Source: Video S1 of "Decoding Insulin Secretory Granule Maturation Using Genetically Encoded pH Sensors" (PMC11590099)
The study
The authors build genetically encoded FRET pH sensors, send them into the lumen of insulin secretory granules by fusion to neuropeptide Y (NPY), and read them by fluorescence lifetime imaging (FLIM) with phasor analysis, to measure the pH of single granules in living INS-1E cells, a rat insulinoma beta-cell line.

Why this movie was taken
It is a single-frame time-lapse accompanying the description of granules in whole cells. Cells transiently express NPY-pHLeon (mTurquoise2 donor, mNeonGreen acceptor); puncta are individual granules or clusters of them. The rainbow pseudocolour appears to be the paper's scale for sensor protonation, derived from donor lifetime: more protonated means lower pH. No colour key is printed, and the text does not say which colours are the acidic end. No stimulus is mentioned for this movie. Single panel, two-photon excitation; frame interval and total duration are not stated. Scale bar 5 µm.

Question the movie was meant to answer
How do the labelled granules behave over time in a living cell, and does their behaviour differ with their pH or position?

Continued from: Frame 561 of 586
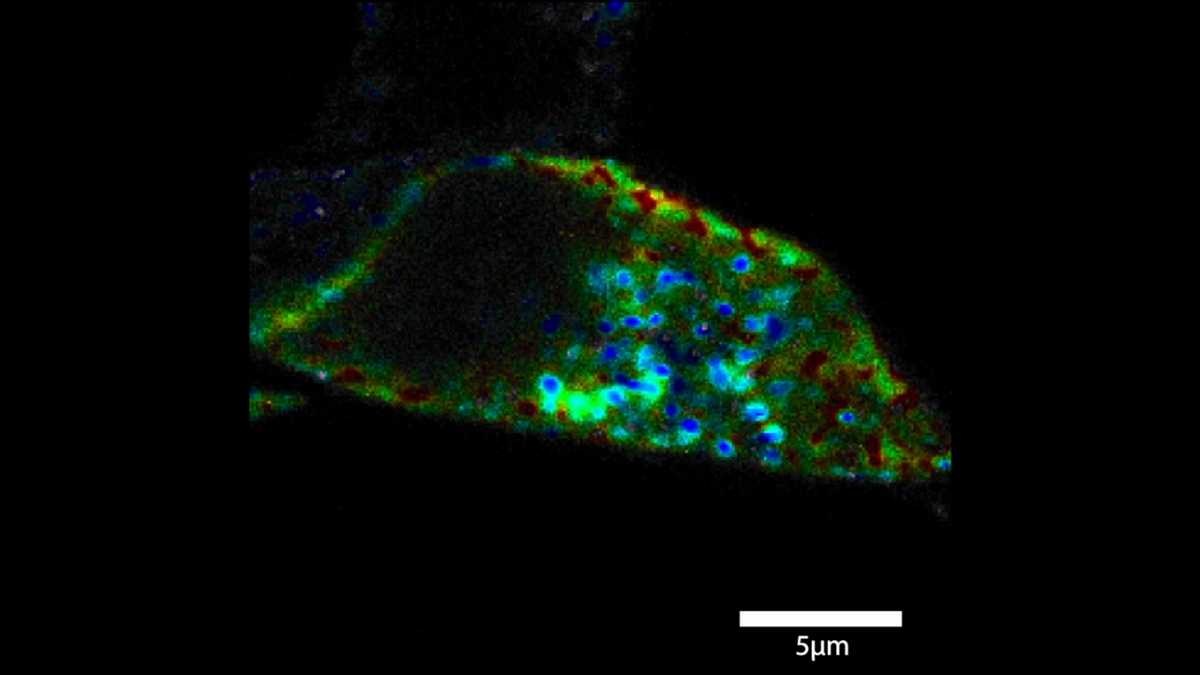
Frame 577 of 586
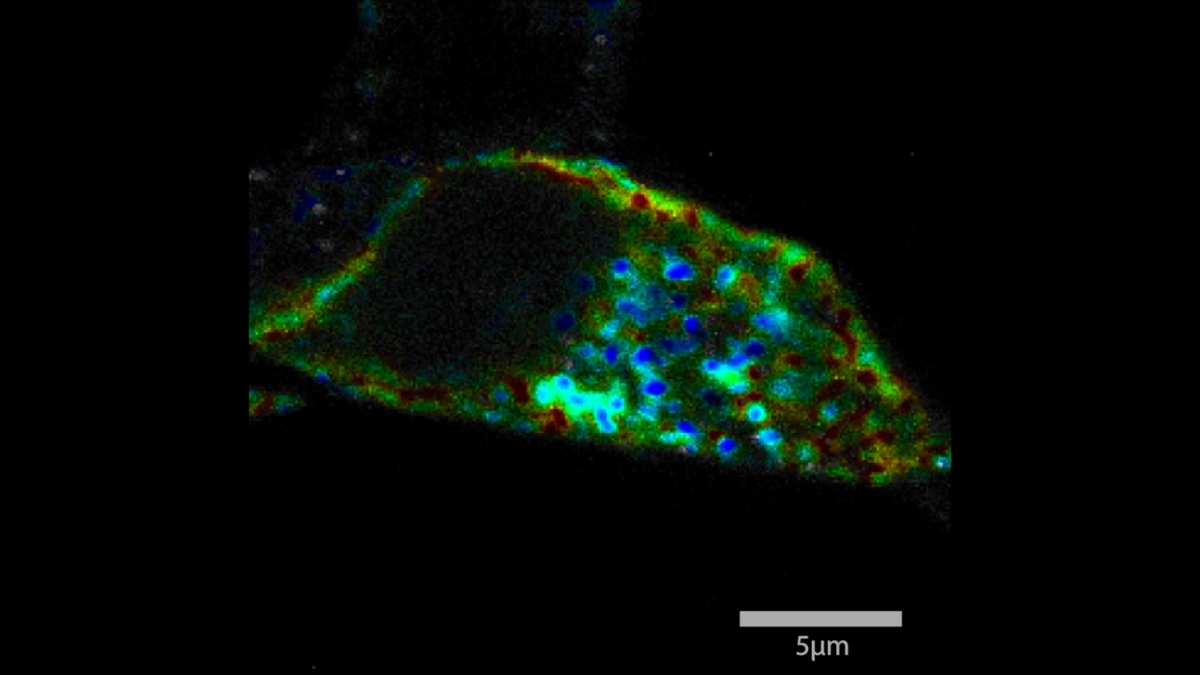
The cell keeps its granules mixing in the same pool, while the long arc at the lower nuclear edge breaks up. Its tipward arm separates into individual granules early on. The rest draws into a mass about a micron shorter, with several acidic cores, so packed granules dominate it again, though Golgi membrane may lie among them.

Nearby granules are held tightly. An acidic granule against the lower membrane stays within about 0.2 µm, its core weakening briefly and returning, as local tethering plus focus changes would give. The acidic granule nuclearward of the upper-membrane punctum shifts about 0.6 µm and loses most of its core late, while a neighbour becomes a compact, strongly protonated body in place. Such opposite changes side by side argue against a cell-wide pH shift; overlap or local focus is likelier.

The large outer body, now nearer the pool, dims and loosens, regains a core for a moment, and ends as a patch of mostly intermediate lifetime. No fusion is evident, and lifetime still does not predict which granules move.

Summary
Beta cells pack proinsulin into granules, and V-ATPases are known to acidify these as they mature. NPY-pHLeon reports luminal pH because protonating its acceptor weakens FRET and lengthens donor lifetime. No frame interval is given, and the 586 frames hold only about 155 distinct images, so times are frame numbers.

Throughout, this INS-1E cell keeps one granule pool beside its nucleus while the granules inside it remix; the number of puncta and their typical lifetime hardly change. Most puncta have the presumably acidic signature; the diffuse signal, probably sensor in the ER, lies toward the other end and is nearly absent from the faint neighbouring cells. Granules file beneath the nucleus around frame 165, then contract into one body by 195. A granule and then the large outer body beside it shift tipward by 1–1.4 µm (337–367), a lower-membrane granule shifts about 0.9 µm (397–427), a lower-membrane cluster spreads into a file (461–487), and the outer body returns poolward by roughly 1.3 µm (510–525). Many granules stay within about 0.5 µm for whole intervals, probably through cytoskeletal confinement or crowding. Lifetimes waver reversibly; neither fusion nor lasting maturation is evident.

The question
Partly. The movie shows well that granules remix locally, pause and occasionally shift about 1 µm while the pool stays put. This fits other INS-1E work, where nearly half of granules were immobile and only about 2% directed in low glucose (PMC12457985). Position matters for lifetime: puncta look less protonated toward the cell edge, though ER signal there adds to this. It does not visibly matter for mobility: puncta that can be matched between images move a median of about 0.1 µm whatever their distance from the edge. Nor does pH clearly matter: strongly protonated puncta seem slightly steadier, but mostly because they stand out better. Acidic granules include held ones (lower membrane, 217–247) and shifting ones (337–367), and a small punctum of fluctuating lifetime stays at one lower-membrane site from about 112 to 259. A followed punctum varies in lifetime about as much as different puncta differ, so single-image values rank granules poorly. This is not proof of independence: crowding limits tracking, and no calibrated key or time base is given.

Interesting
1. A large, strongly protonated body recurs at the pool's outer side, losing and regaining its core, and later moves poolward through a diffuse phase. It could be a granule cluster or a degradative compartment receiving granules. I moderately favour a cluster, since lobes repeatedly appear. LAMP1 co-labelling and fast volumetric or super-resolution imaging would test this.

2. A bright, intermediate-lifetime patch persists at the lower nuclear edge while its shape changes (1, 307, 577). It certainly includes packed granules; Golgi or trans-Golgi membrane with newly budded, less acidic granules is possible, but my confidence is low. A TGN marker and pulse-chase labelled NPY would separate new from old granules.

3. Two neighbouring acidic structures move tipward one after the other, nearly touching, then stop (337–367), while other puncta hold. A shared microtubule, a physical link or local cytoskeletal flow could carry them. The shift is fairly secure, its cause speculative. Tubulin and actin labelling, followed by nocodazole or latrunculin, with tracking, would distinguish these.

